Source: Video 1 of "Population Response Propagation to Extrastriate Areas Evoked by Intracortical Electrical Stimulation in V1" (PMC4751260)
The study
The authors give single electrical pulses through a fine glass electrode in the primary visual cortex (V1) of urethane-anaesthetised adult C57BL/6 mice. They image the cortical surface with the voltage-sensitive dye RH1691 to study transmission from V1 to the surrounding higher visual areas.

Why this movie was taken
It belongs to a test in which tetrodotoxin (TTX), which blocks sodium channels and so action potentials, is ejected from a second electrode in layer II/III at a site assigned to the lateral area LM. Four maps of one right hemisphere: V1 control (V1 pulse before TTX), TTX control (pulse through the TTX electrode before TTX), TTX (V1 pulse after TTX), and V1 control–TTX (difference). Colour codes fluorescence change, mainly from membrane potential in superficial layers; no colour bar or orientation is visible in the frames seen. Pulses are 50 µA, 250 µm deep. The clock runs from −5 to 99 ms, about 1 ms per frame, presumably with the pulse at 0. Maps are trial averages, smoothed over 3 frames. Scale bar 1 mm.

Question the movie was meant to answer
Does silencing the injected site alter the cortical response to V1 stimulation, and if so where and when?

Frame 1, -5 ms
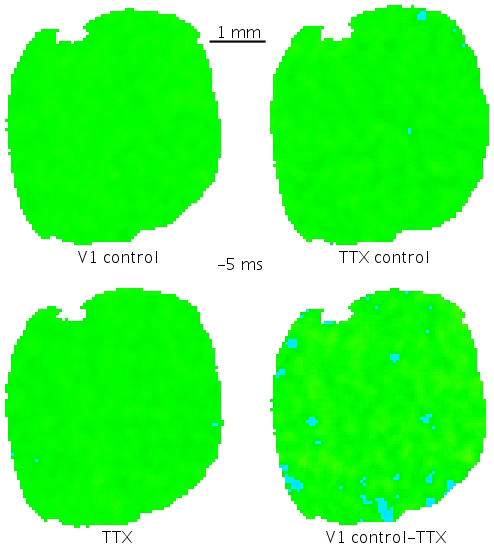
The mouse visual cortex is at its pre-stimulus baseline. V1 and the higher visual areas around it, including LM, are linked by reciprocal, mostly glutamatergic axons, while local GABAergic interneurons limit how long and how far excitation spreads. RH1691 sits in the membranes of this tissue, so each map point pools voltage from many superficial dendrites, axons and cell bodies, largely subthreshold synaptic potentials rather than single spikes.

A pulse 250 µm deep in V1 should directly excite axons and neurons near the tip, then recruit targets synaptically. TTX at the LM site should stop local neurons firing, but also stop action potentials in axons entering or crossing it. A lost response there could therefore mean failed input as well as silenced local cells; changes elsewhere would test whether LM relays activity onward or back to V1.

At −5 ms, no area shows organised depolarisation: the three response maps are nearly uniform. The difference map has scattered small patches, densest near one border, most likely residual noise enlarged by subtraction and perhaps a finer scale. Flatness does not mean silence, since averaging removes spontaneous activity not locked to the pulse, and changes relative to baseline would hide any steady shift caused by TTX.

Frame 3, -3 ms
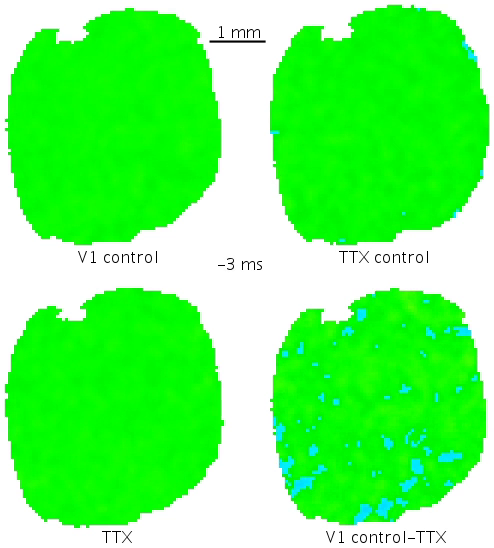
The visual cortex is still at baseline: no area shows an organised, stimulus-locked depolarisation, and all three response maps stay nearly flat apart from a few isolated points, mostly at the edge. V1 has presumably not yet been stimulated, so neither LM nor any other target has a pulse-driven input that TTX could remove.

In the difference map, small patches become more numerous by −3 ms, still densest toward the same border. Most shift or change shape within 1–2 ms and form no front spreading from one source, so they cannot be read as a TTX effect. They fit residual noise, perhaps with a small contribution from spontaneous membrane-potential fluctuations that averaging has not fully cancelled; under urethane, cortex is known to alternate slowly between active and quiet states. A genuine effect of silencing the LM site should be larger than this scatter, spatially coherent and sustained after the pulse.

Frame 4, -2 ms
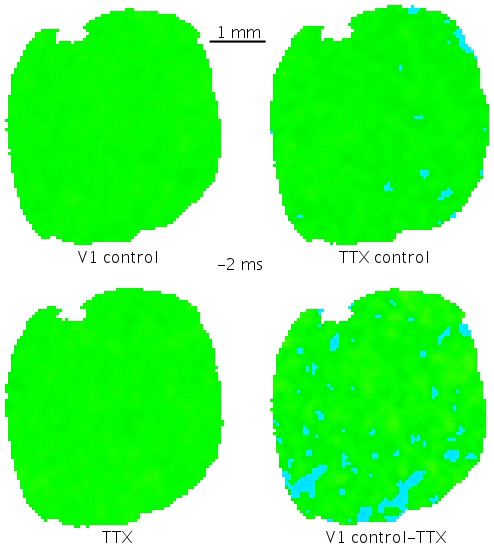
The visual cortex remains at baseline: V1 shows no depolarisation in either V1-pulse map, and neither LM nor its neighbours has a response that TTX could have reduced. The pulse is presumably still 2 ms away, so the few extra points in the TTX control map cannot be evoked activity either.

Not all of the difference signal is as fleeting as the last note implied. Most small patches change again, but two groups near the densest border persist and merge into larger, oblique strips. Persistence over 1 ms is weak evidence of a real voltage change, because three-frame smoothing makes neighbouring maps share data. The strips could be incompletely averaged spontaneous activity, or, judging by their elongated shape, residual pulsation of surface vessels; these frames cannot separate the two. Since they precede the pulse, a later difference at this border would be less convincing as a TTX effect than one arising elsewhere.

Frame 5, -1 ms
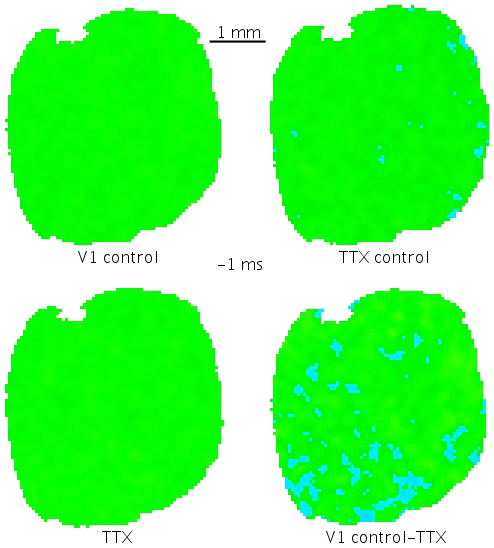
The visual cortex is still at baseline 1 ms before the presumed pulse. V1 and the LM site show no organised depolarisation in any response map, and the few points in the TTX control map have simply rescattered, mostly along one edge. Even if the three-frame smoothing lets the 0 ms sample into this map, no evoked signal is visible yet.

In the difference map, the same border region stays the most affected, but one oblique strip has broken into fragments while the other has thickened irregularly. This weakens my earlier vessel reading, which leaned on strip shape: a mouse heartbeat lasts roughly 100 ms or more, and urethane slow waves usually last longer, so neither should redraw an outline within 1 ms. More likely, fast recording noise is riding on a small, slower offset between the two averages. Nothing spreads from the border into neighbouring cortex, so there is no sign of synaptic propagation or of a TTX effect.

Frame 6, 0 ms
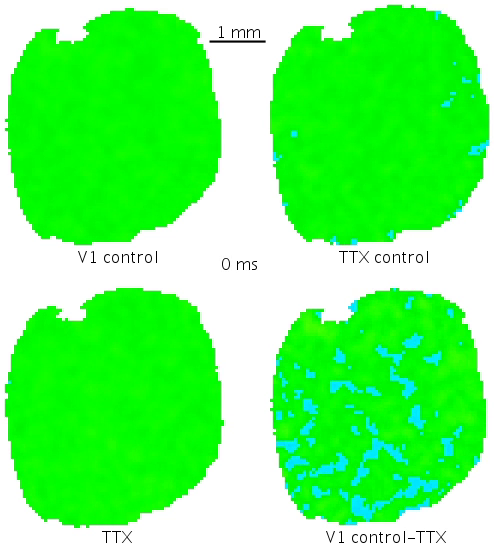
At the presumed moment of the pulse, the visual cortex still shows no evoked depolarisation. Neither V1 map has a focus around the stimulated site, and the TTX control map has none at the LM site, only rescattered points, mostly near the edge. This does not mean the pulse failed. Axons near the tip can fire within a fraction of a millisecond, but they make up little of the membrane pooled by RH1691. Their synaptic targets need roughly another millisecond or more to begin depolarising, and three-frame smoothing would dilute a signal that had just begun.

The difference patches now extend well into the interior, some as branching strips, although the earlier border remains the most densely covered. They appear at many separate places at once, without a visible source or front, while both parent maps stay flat. A slight offset between the averages, crossing one colour step, probably explains this better than a TTX effect.

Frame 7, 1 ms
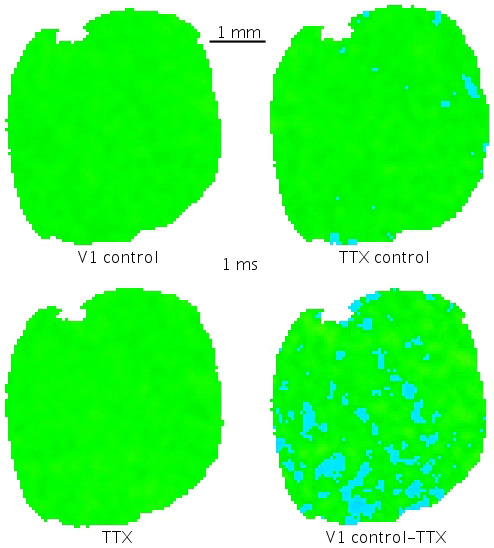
The visual cortex still shows no evoked depolarisation 1 ms after the presumed pulse: V1 stays flat before and after TTX, and the LM site stays flat when stimulated directly, with only rescattered points. Some V1 axons have probably fired by now, but their spikes are brief and occupy little membrane. Thin cortical axons typically conduct at a few tenths of a millimetre per millisecond, so, with the synaptic delay added, an area about 1 mm away should need several milliseconds to respond. TTX therefore has no visible transmission to remove yet, and the flat maps do not test its effect.

The difference patches mostly change shape again. They cover as much of the interior as before, about a sixth, but grow denser toward the earlier border. Without a front or a response in either parent map, this still fits noise on a weak baseline offset.

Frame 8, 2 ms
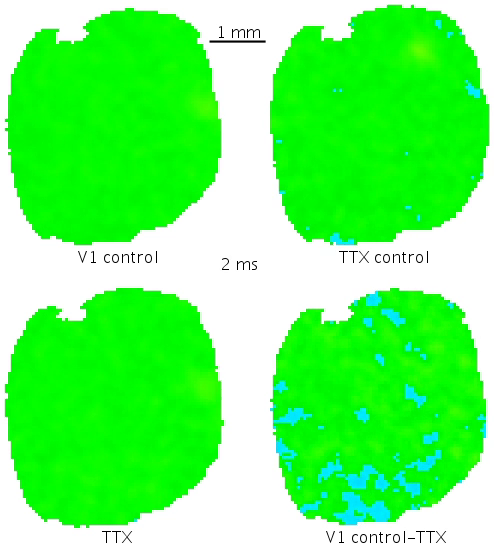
The cortex is probably beginning to respond to the pulse. A faint, smooth rise, a few tenths of a millimetre across, appears near the imaged border in both V1-pulse maps, at matching positions, and another, slightly clearer, at a separate site in TTX control. These presumably mark the two electrode tips, V1 and the LM site, roughly 1.3 mm apart. Directly excited cells and axons, plus the first local synaptic potentials in superficial dendrites, probably supply the signal; smoothing may blur its onset by about 1 ms.

The V1 rise looks similar before and after TTX, and the difference map has no matching focus. So far, this suggests that TTX has not spread enough to block V1's initial excitation. The TTX control rise suggests that the LM site was excitable before the drug. Neither V1 pulse yet evokes a visible response there, so transmission remains untested. Difference patches thin in the interior but stay dense near the earlier border, away from both foci, still fitting noise on an offset.

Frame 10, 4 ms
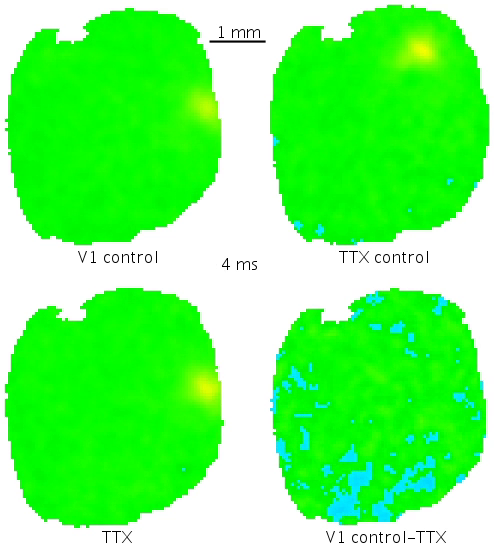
V1 and the LM site are amplifying their own responses at the stimulated points: the faint rises grow steadily through 3 and 4 ms without moving, which confirms that they mark the two electrode tips. Growth over milliseconds, longer than a single axonal spike, suggests summing synaptic potentials as directly fired cells excite neighbours through local glutamatergic connections. A dim skirt widens around each focus, longer on one side at the LM site, but no separate area lights up.

After TTX, V1 responds as strongly as before, so the drug has not blocked its local excitation. Its map looks slightly stronger at 4 ms, but the difference map has no V1 focus: the TTX map appears to be drawn on a scale about 20% more sensitive, so the two maps cannot be compared by colour alone. The difference map gains only small patches near V1, no larger than its scatter elsewhere. LM remains unresponsive to V1 even before TTX, so transmission is still untested.

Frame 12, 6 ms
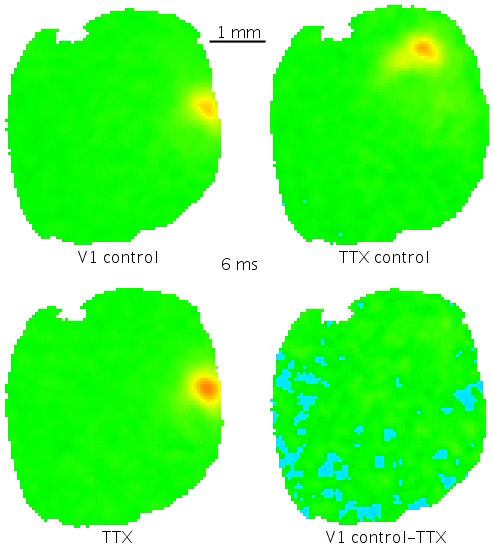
V1 and the LM site keep recruiting local neurons: both foci strengthen at fixed positions through 5 and 6 ms, with wider depolarised skirts. This fits recurrent glutamatergic excitation, with horizontal axons carrying weaker synaptic input outward. Spread around the LM site is uneven, with a distinct lobe on the side away from V1. A second, very faint haze is appearing toward V1, perhaps the first sign that LM-to-V1 axons are releasing transmitter; at about 1 mm in 6 ms the timing is plausible.

V1 may now respond slightly more after TTX: a growing difference patch begins to overlap its focus at 6 ms. Once the differing map scales are allowed for, the excess is only about 3%. Lost ongoing LM drive to V1 interneurons could cause it, but so could drift in cortical state or in the stimulus. Near the LM site, the difference map shows only a slight opposite tint, with no clear V1-evoked response before TTX, so blocked transmission is not yet shown.

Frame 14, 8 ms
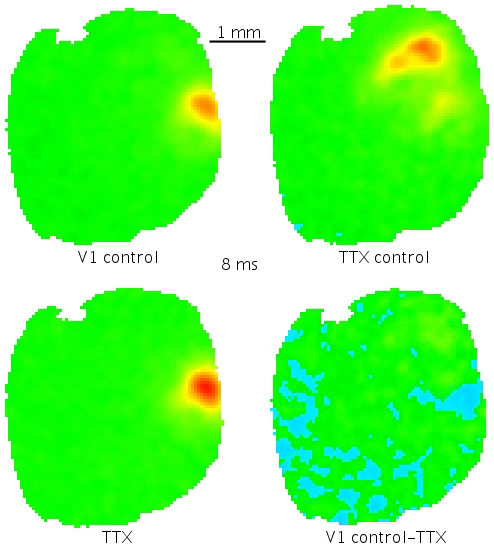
LM is now driving at least two separate targets. In TTX control, the lobe away from V1 becomes a second peak about 0.5 mm from the electrode, so my earlier picture of uneven spread was incomplete: axons probably excite a preferred patch, perhaps in another higher area. The haze toward V1 becomes a distinct weak focus about 1 mm from the LM site, supporting synaptic transmission. It lies about 0.5 mm short of the V1 tip, perhaps in a V1 region matched to this LM site.

A V1-to-LM effect may also be emerging. The difference map gains a faint, broad positive tint around the LM site that strengthens through 7 and 8 ms, as expected if TTX removes a weak V1-evoked response. That response is barely visible in V1 control, so this remains tentative.

V1's excess after TTX grows in strength and extent but reaches only about 7% after allowing for the map scales. Negative patches also enlarge far from V1, so state or baseline drift remains as likely as lost inhibition.

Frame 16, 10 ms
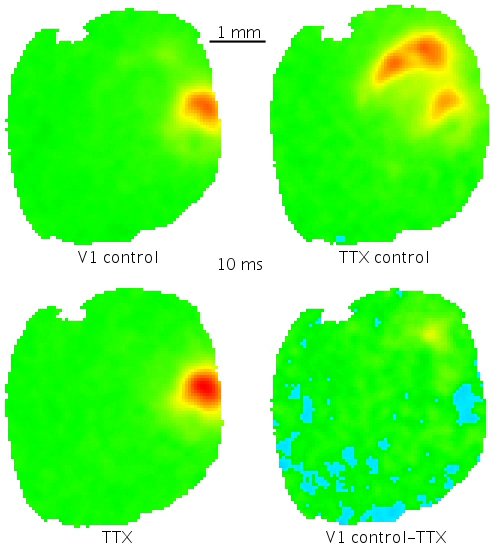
V1 is now exciting the LM site, and this early response is missing after TTX. Before the drug, a weak depolarisation emerges within about 0.1–0.2 mm of the LM electrode. After TTX that point stays flat despite a strong V1 response, and the broad difference tint sharpens into a focus there through 9 and 10 ms. Appearing about 1 mm from V1 at 8–10 ms, it fits axonal conduction plus synaptic delay. TTX leaves glutamate receptors working, so silencing local spikes alone should spare some direct synaptic potential. The flat site suggests that incoming axons are blocked too, although the signal is still weak.

With LM stimulated directly, its own peak begins to level off while both targets strengthen, the one toward V1 fastest, consistent with downstream recruitment. Some of this may come from V1 axons fired backwards.

V1's excess after TTX is no longer spreading, contrary to the trend in my last note: its difference patch shrinks as the pre-TTX response broadens. Distant negative patches shrink too, so baseline drift probably contributes.

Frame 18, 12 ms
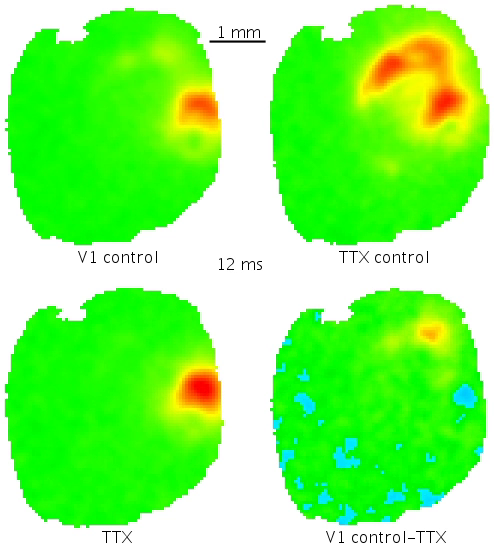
LM is now relaying or gating excitation beyond its own site. Before TTX, V1 stimulation strengthens the LM response and, about 1–2 ms after it, evokes a second weak focus roughly 0.7 mm farther on, close to the patch that direct LM stimulation drives. After TTX the LM site stays almost flat, but a faint focus remains at the patch, about a third of its control strength. The delay and matching position support a V1-to-LM-to-patch relay, while the remnant suggests that some V1 input arrives by another route. TTX could also block V1 axons crossing LM, or have diffused toward the patch.

With LM stimulated directly, its own peak now dims slightly while its targets keep strengthening, so activity outlasts its source. The V1-side target becomes the strongest, still about 0.5 mm from the V1 tip, and a faint focus about 2 mm from LM may be another higher area.

A weak positive difference near that V1-side target could be lost LM feedback, but it was already visible at 10 ms, early for a round trip. V1's small excess after TTX has almost gone.

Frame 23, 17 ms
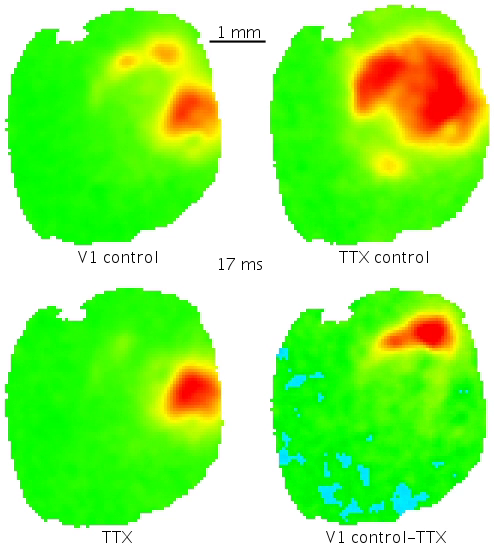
V1 is now driving LM and its partner patch strongly. Before TTX both foci intensify through 17 ms, and a faint streak appears beyond the second. After TTX the LM site stays nearly flat, and the two difference foci grow and fuse, so the loss is large and sustained. It is not complete: the faint response at the partner patch strengthens but stays near a third of control, and the streak gains a trace. Some V1 input therefore probably bypasses the blocked tissue, and LM may amplify a parallel pathway instead of being the only relay. Tracing in mice supports this: most V1 axons branch to more than one area, often to LM and AL together (PMC8641241).

V1's excess after TTX is gone by 17 ms, arguing against sustained disinhibition. A weak positive band now runs from LM along V1's inner flank, late enough for lost LM feedback, although blocked lateral spread could also contribute.

With LM stimulated directly, its targets merge into one broad active region and the distant focus strengthens. LM itself brightens again, so its earlier dimming was only temporary; returning excitation is a likely cause.

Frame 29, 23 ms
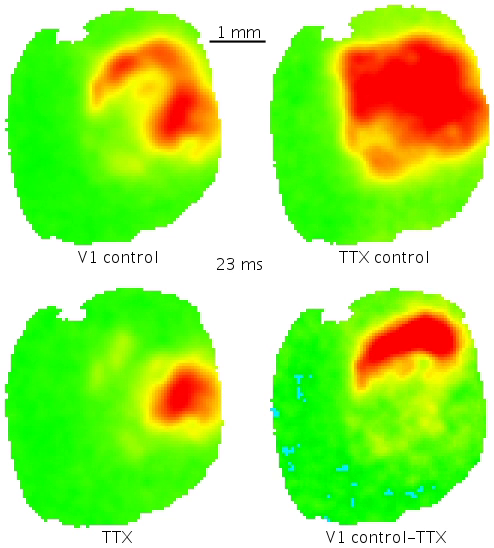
V1 is now engaging a continuous chain of higher-area cortex. Before TTX, LM and its partner patch fuse into an arc, the former streak grows into its strong far end about 1.5 mm from LM, and a bridge joins LM to V1. The partner overtakes LM, probably by summing V1 and LM inputs with its own recurrent excitation.

After TTX, most of the arc response is lost, but two faint patches persist at the partner and far-end positions. This strengthens the case for surviving parallel V1 input that LM normally amplifies, though TTX diffusion or blocked passing axons could still explain part of the loss. V1 also reaches the distant area driven by direct LM stimulation; a weaker response there survives TTX.

Inside V1, the peak shifts inward by about 0.2 mm with and without TTX, so this spread does not need LM; inhibition may be dimming its outer side. V1 itself is now weaker after TTX, by about 10% at the tip and 20% on its LM-facing flank, although the two maps look alike because of their scales. Lost feedback or lateral spread could cause this, as could a change in cortical state. With LM stimulated directly, its targets merge further and reach the distant focus.

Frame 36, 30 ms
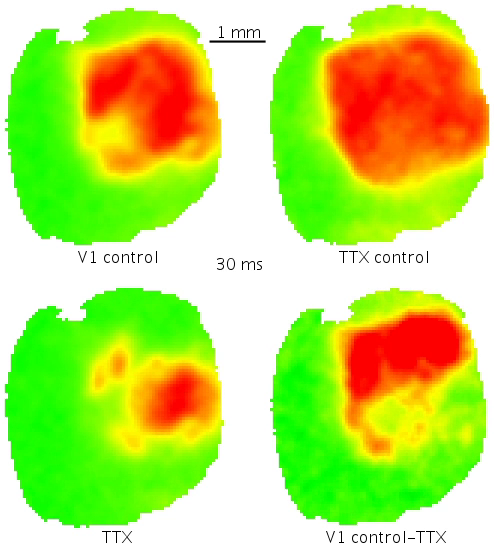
V1's response is becoming a nearly closed ring of higher-area excitation, and at this stage its strength depends on tissue at the TTX site. Before TTX, the arc thickens inward, its partner-to-far-end stretch becomes as strong as V1, and the distant area, clear from about 27 ms, joins both V1 and the arc. Converging cortico-cortical inputs and local recurrence probably sustain this, leaving one weaker interior gap.

After TTX, LM stays nearly unexcited, but two patches near the partner and far end strengthen, as does the distant area. This supports V1 input bypassing the blocked site. The first patch's peak moves to about 0.3 mm farther from LM than the original partner focus. The control arc peak moves the same way, so recruitment itself shifts, though TTX may also be weakening the side nearer LM.

The lost response now reaches the distant area and V1: V1's tip and inner flank are about 20–25% weaker after TTX. V1's first response was spared, so this later loss is consistent with missing LM feedback, but blocked lateral spread or state drift could contribute. With LM stimulated directly, activity weakens at its peak but spreads outward, perhaps as inhibition or synaptic depression limits early-recruited cortex.

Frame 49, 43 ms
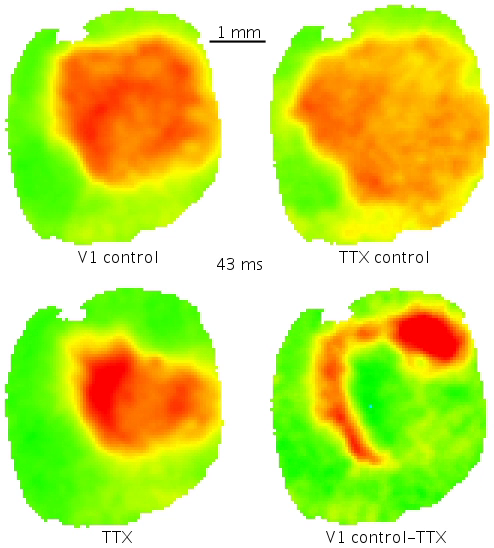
Excitation reaches most higher-area cortex without help from the silenced LM site, only later and more weakly. After TTX, the patches near the partner and far-end positions strengthen and fuse between about 34 and 39 ms, then become stronger than V1 itself, while the surviving response joins V1 into one region. V1 input that bypasses the block, amplified by local recurrence, probably drives this. The far end of the arc peaks roughly 10 ms later than in control at a similar strength for that moment, whereas the original partner site, nearer LM, reaches only about half its control peak.

The difference splits accordingly. Around LM a core of roughly 1 mm stays lost, even beside strongly active cortex, and probably outlines the effective block. Elsewhere it thins to a rim moving outward, as expected if the TTX wavefront lags the control. Inside the rim it falls to about zero because control cortex is fading as TTX cortex peaks.

Before TTX, the V1 pulse fills its interior gap by about 37 ms, then dims while its outer edge advances at about 0.02–0.05 mm/ms depending on direction. In mouse V1, most of the signal evoked by the same kind of pulse spreads at 0.05–0.07 mm/ms, attributed to multisynaptic relay (PMC4521781); a similar process probably acts here. Direct LM stimulation fades and spreads similarly.

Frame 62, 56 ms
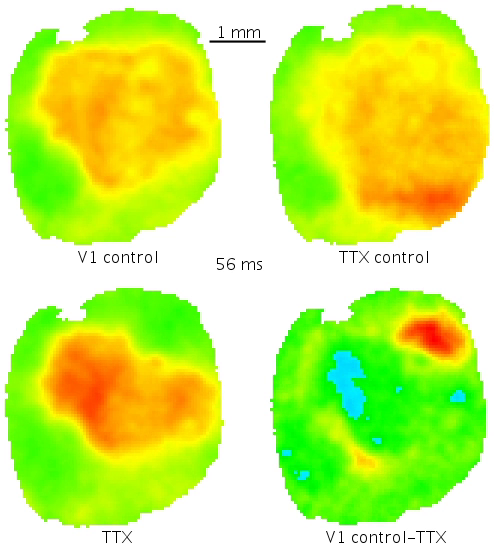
The network is settling back toward baseline, and the cortex beyond the TTX block completes much of its delayed recruitment. Before TTX, the V1-evoked response dims almost everywhere, and its outer edge stops advancing at about 53 ms. After TTX, the wavefront advances faster on the side away from V1, about 0.5 mm in 13 ms, and nearly catches up there, though it stays 0.2–0.4 mm short toward and beyond the distant area. The lost-response rim fades to a small remnant near that area, partly through this advance and partly because the control is fading. Behind it, a negative patch grows because the later TTX response is still slightly stronger. The block therefore delays this cortex but also limits the extent reached.

Around LM, the deficit persists but shrinks and weakens. That is not drug recovery: the control response is fading while LM stays nearly flat after TTX, with a stationary border against active cortex.

With LM stimulated directly, activity no longer simply fades and spreads. Its strongest focus shifts roughly 1 mm along the border opposite LM, beyond the V1 tip, perhaps through sequential recruitment of freshly excitable cortex while earlier areas become inhibited or synaptically depressed.

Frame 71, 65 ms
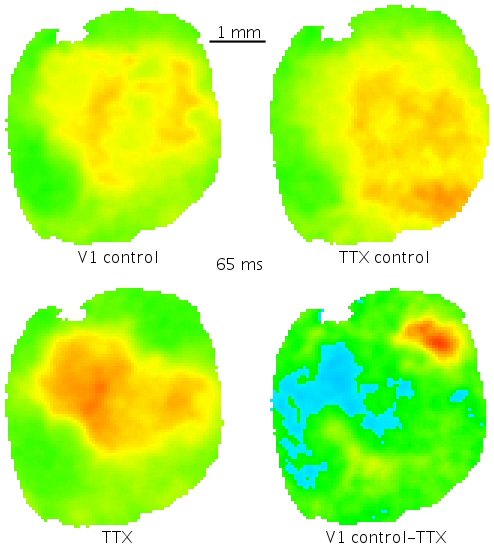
Excitation is now collapsing across the network rather than spreading, probably because inhibition, synaptic depression and repolarisation outweigh recurrent drive. Before TTX, the V1-evoked response fades into two main bands, one along the arc and one near V1. After TTX the response also dims, with peaks near the same two places. It is about 10% above control along the outer arc but no stronger near V1, where the TTX map's more sensitive scale exaggerates it. Persistence there therefore does not require LM firing, fitting local recurrence and V1 input that bypasses the block.

The lost-response rim nearly disappears, but this is not only catch-up: the TTX edge now barely moves while the control fades. The LM deficit shrinks for the same reason, since LM stays nearly flat after TTX. The negative core over the arc fits delayed decay. Its extension into weakly active border cortex by 65 ms looks abrupt because it crosses one colour step, but it has the same source: there the late TTX wave still rises while the control falls.

With LM stimulated directly, the late activity along the border opposite LM contracts toward one end, so its shift has stopped.

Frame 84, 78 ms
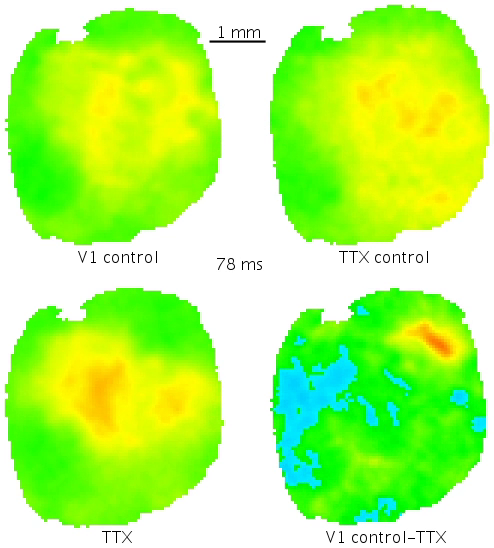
The visual cortex keeps repolarising without recruiting anything new, as excitatory input winds down under inhibition and synaptic depression (likely causes that voltage imaging alone cannot separate). With the same kind of pulse in mouse V1, GABA-A antagonists prolong the falling phase (PMC4521781), so inhibition probably contributes here too. Before TTX, V1's response sinks to a weak, broad plateau. After TTX, it decays to two small peaks, one along the arc and one near V1. Both look stronger than control only because of the map scales: the difference there is now close to zero. The excess over the outer arc fades by 78 ms, which fits delayed decay better than lasting disinhibition from losing LM.

LM remains almost unexcited after TTX, and its deficit narrows to a weaker oblique strip as the control response there fades. This is therefore the longest-lived clear loss, with no evidence of recovery from the drug. The negative border extension persists to 78 ms as both responses there decline in parallel, about 10–15 ms apart, which favours late-arriving depolarisation after TTX, although a small baseline offset may add to it.

With LM stimulated directly, late activity opposite LM falls into the surrounding plateau by about 74 ms, leaving scattered weak patches.

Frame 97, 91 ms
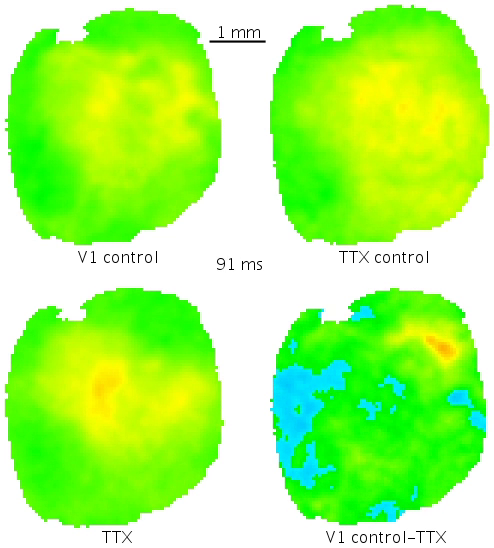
The cortex has passed from rapid repolarisation into a slow tail. Before TTX, V1's response falls by only about 15% in 13 ms and remains a weak, broad plateau, and direct LM stimulation ends similarly as its last stronger patches dissolve. Residual synaptic depolarisation could sustain such a tail. So could glial depolarisation, known to add slow components to voltage-dye signals, or baseline drift.

After TTX, the peak near V1 fades into its surroundings by about 87 ms, while the one along the arc shrinks but persists. It marks the strongest remaining site, not delayed activity, because the control is just as strong there and the difference is near zero. The arc's delayed decay has therefore already ended, without needing LM firing.

LM stays nearly flat after TTX, and its deficit weakens to a small core as control activity fades, so recovery from the drug remains unsupported. At the negative border patch, both responses keep falling in parallel, leaving a small, steady difference; a late TTX response with a slow tail and a baseline offset would look alike here.

